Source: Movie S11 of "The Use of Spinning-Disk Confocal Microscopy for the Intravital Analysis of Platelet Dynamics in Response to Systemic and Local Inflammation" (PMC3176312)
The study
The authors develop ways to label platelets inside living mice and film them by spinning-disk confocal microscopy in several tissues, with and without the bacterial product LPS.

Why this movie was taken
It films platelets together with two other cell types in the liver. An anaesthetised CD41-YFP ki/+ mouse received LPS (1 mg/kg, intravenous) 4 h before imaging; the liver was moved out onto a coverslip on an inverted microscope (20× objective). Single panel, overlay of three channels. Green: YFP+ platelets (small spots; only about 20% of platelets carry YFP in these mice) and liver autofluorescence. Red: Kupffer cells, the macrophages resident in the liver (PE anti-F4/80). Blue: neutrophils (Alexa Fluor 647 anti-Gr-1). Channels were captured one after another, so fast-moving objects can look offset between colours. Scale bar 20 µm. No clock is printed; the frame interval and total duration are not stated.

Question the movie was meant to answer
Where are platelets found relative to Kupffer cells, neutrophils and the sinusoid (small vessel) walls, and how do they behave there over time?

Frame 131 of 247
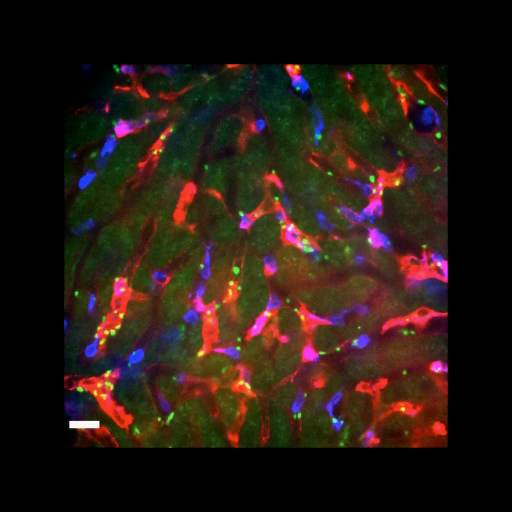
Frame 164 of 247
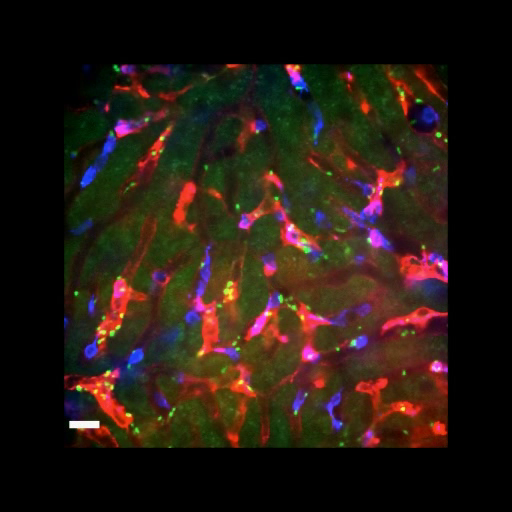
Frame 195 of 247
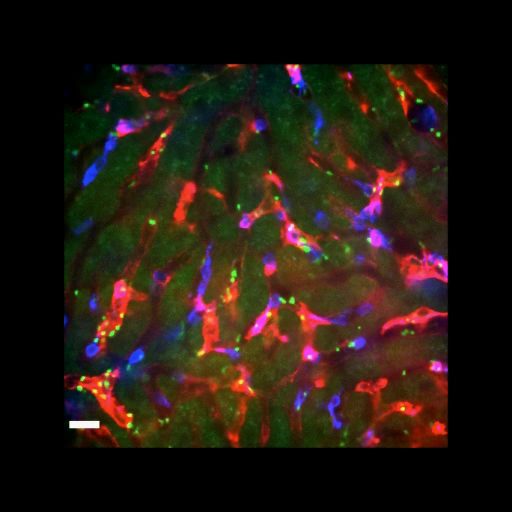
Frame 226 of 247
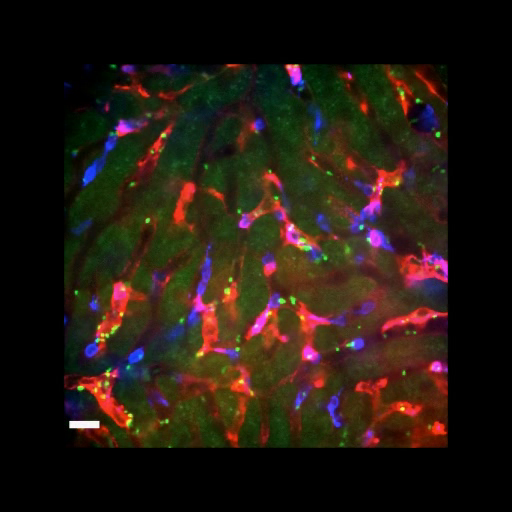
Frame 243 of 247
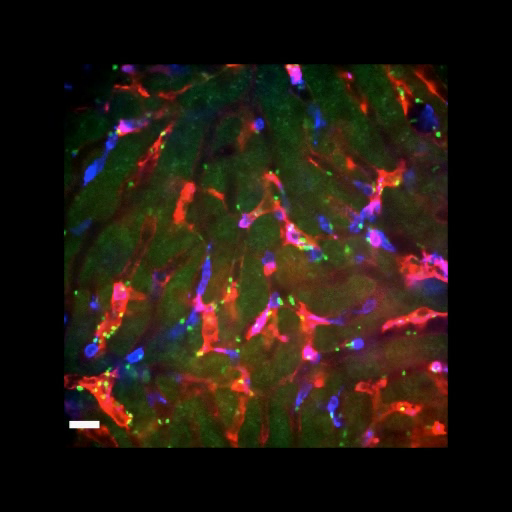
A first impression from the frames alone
Elongated platelet rows form at two distant sites in the same few looks, then each shrinks to compact, lasting spots. Seen: an elongated CD41-YFP spot lies just beyond the lower end of the upper-left slender Kupffer cell at frame 160. By frames 164-173 a short row of two or three joined spots lies on that end. By about frames 194-201 it is one compact spot, which stays to frame 243. The central chain in the notes follows the same course over nearly the same looks, ending as two persistent spots. Inference: a string of platelets may catch, then pack, retract or lose its weaker members, leaving a stable anchor. The shared timing could reflect a burst of arrivals, such as a flow change or shed aggregate, or could be chance. The notes describe only the central site.

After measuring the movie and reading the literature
Two platelet rows, ordinary timing, different fates
In one inflamed mouse liver, two groups of platelets line up and later look compact over the same stretch of film, but similar arrivals occur at other times, one group gains platelets as it bunches, and the other mostly fades before a spot brightens at the same place.

The tests that would settle this, with fibrin and von Willebrand labels, depth stacks and every platelet labelled at these sites, cannot be run here. Of those that could, most went against a shared event and against simple packing.

Platelets in the LPS-treated liver catch on Kupffer cells, neutrophils and vessel walls, and clusters keep changing. The first reader saw two rows form near frame 160 and each shrink to lasting spots. The film holds 42 independent looks. Neither site follows that course exactly.

At upper left a bright elongated signal appears for one look; a beaded row then sits on the Kupffer cell's end for two looks. Three quarters of its light goes in the next look, and a spot there brightens slowly, from 624 to 2,734. Loss or defocus, then build-up or refocus, fits; packing of a fixed set does not.

At the centre, spots already bridge the gap before frame 160. Signal rises from about 3,000 to about 12,000 and stays near there. Its right-hand group shortens between looks 170 and 194 at all nine measurement settings, by 23-73%, with signal changing by -7% to +17%; but signal is about a third higher in between, so platelets or depth changed too. Denser regrouping is seen; its cause is untested.

Timing is not convincing. Of 71 sustained gains, 8 fall in looks 158 and 164 against 4.0 expected (P about 0.054). That leans towards a shared rise, but other adjacent pairs hold 8, 9 and 10, and 69 of 71 events have a distant partner by then, as chance predicts. New objects are 6 and 8 against a mean of 5, and one of the two elongated arrivals counted is at neither site. No tissue-wide focus step is seen.

Elsewhere, S10 has one possible chain that gathers and then loses light. Tracing elongated arrivals gave 0 packing-like fates in 27 (S11 4, S10 4, S9 2, S5 17), though the tracer also missed the central site. One S9 trace proved to be a streak passing a resident platelet, as a 425 ms exposure would give.

The paper reports aggregates that anchor, expand and slough off, and Figure 4B shows apparently this field as a still. Figures S7 and S8 give labelled fraction and cell areas only. What remains is one local case, perhaps two, of a row becoming denser while membership may be changing.

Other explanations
1. Shared burst, flow change or shed aggregate: about 12%. For: 8 of 71 gain events in looks 158+164 (P about 0.054); new objects at 164 rank 8th of 40. Against: similar or larger pairs elsewhere; elongated arrivals not raised; central row pre-existed.
2. Tissue-wide focal shift: about 5%. Against: no sharpness step; platelets on the same Kupffer cell dim (15,983 at look 164 to 11,264 at the end) while the upper-left spot brightens. A local change of depth at upper left is about 50% for that detail and untested.
3. Motion blur (425 ms YFP exposure): about 50% for the single elongated object at frame 160; unlikely for the row, which keeps its shape for two looks. In S9 only 2 of 245 elongated arrivals lasted four looks; one of these, checked by eye, was a passing streak beside a resident spot, so automated traces can mimic shrinkage.
4. Active contraction of a fixed set: about 8% at the centre, under 5% at upper left. For: shortening at all nine settings. Against: flux rises by about a third between, shortening is only 23-31% at the lowest threshold, 0 of 27 traced arrivals pack, compactions and expansions are similar (S11 10 v 7, S10 5 v 9, S9 1 v 1). Both searches missed the central site, so neither excludes it; flow pushing gives the same picture.

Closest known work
PMC3176312 (opened): nearest; same movie, dynamic aggregates that anchor, expand and slough in LPS liver. Left over: two local time courses, one of them a row becoming denser. PMC5668372 (opened, passages): platelets contract and compact fibrin in vitro; similar outcome, but fibrin imaged, no blood flow. PMC8564511 (opened, passages): Kupffer cells destroy desialylated platelets; bears on retention, no matching time course in passages read. PMC1550823 (abstract in search only): platelet adherence counts in septic rat liver. PMC12732175 (abstract in search only): neutrophil traps promote clot contraction.

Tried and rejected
Synchronised onset: not supported, though the gain test was borderline (P about 0.054). Global focus step or drift. Packing at upper left (75% loss). First upper-left window was misplaced on a neighbouring neutrophil and discarded. First tile test missed the upper-left site, replaced by one that finds both. Compaction search and elongated-arrival tracing both missed the central case, so their negatives are weak. Packing as a common fate: 0 of 27 traced arrivals. Could not be run: fibrin and von Willebrand factor labels, z-stacks, all-platelet label at 20x for these sites.

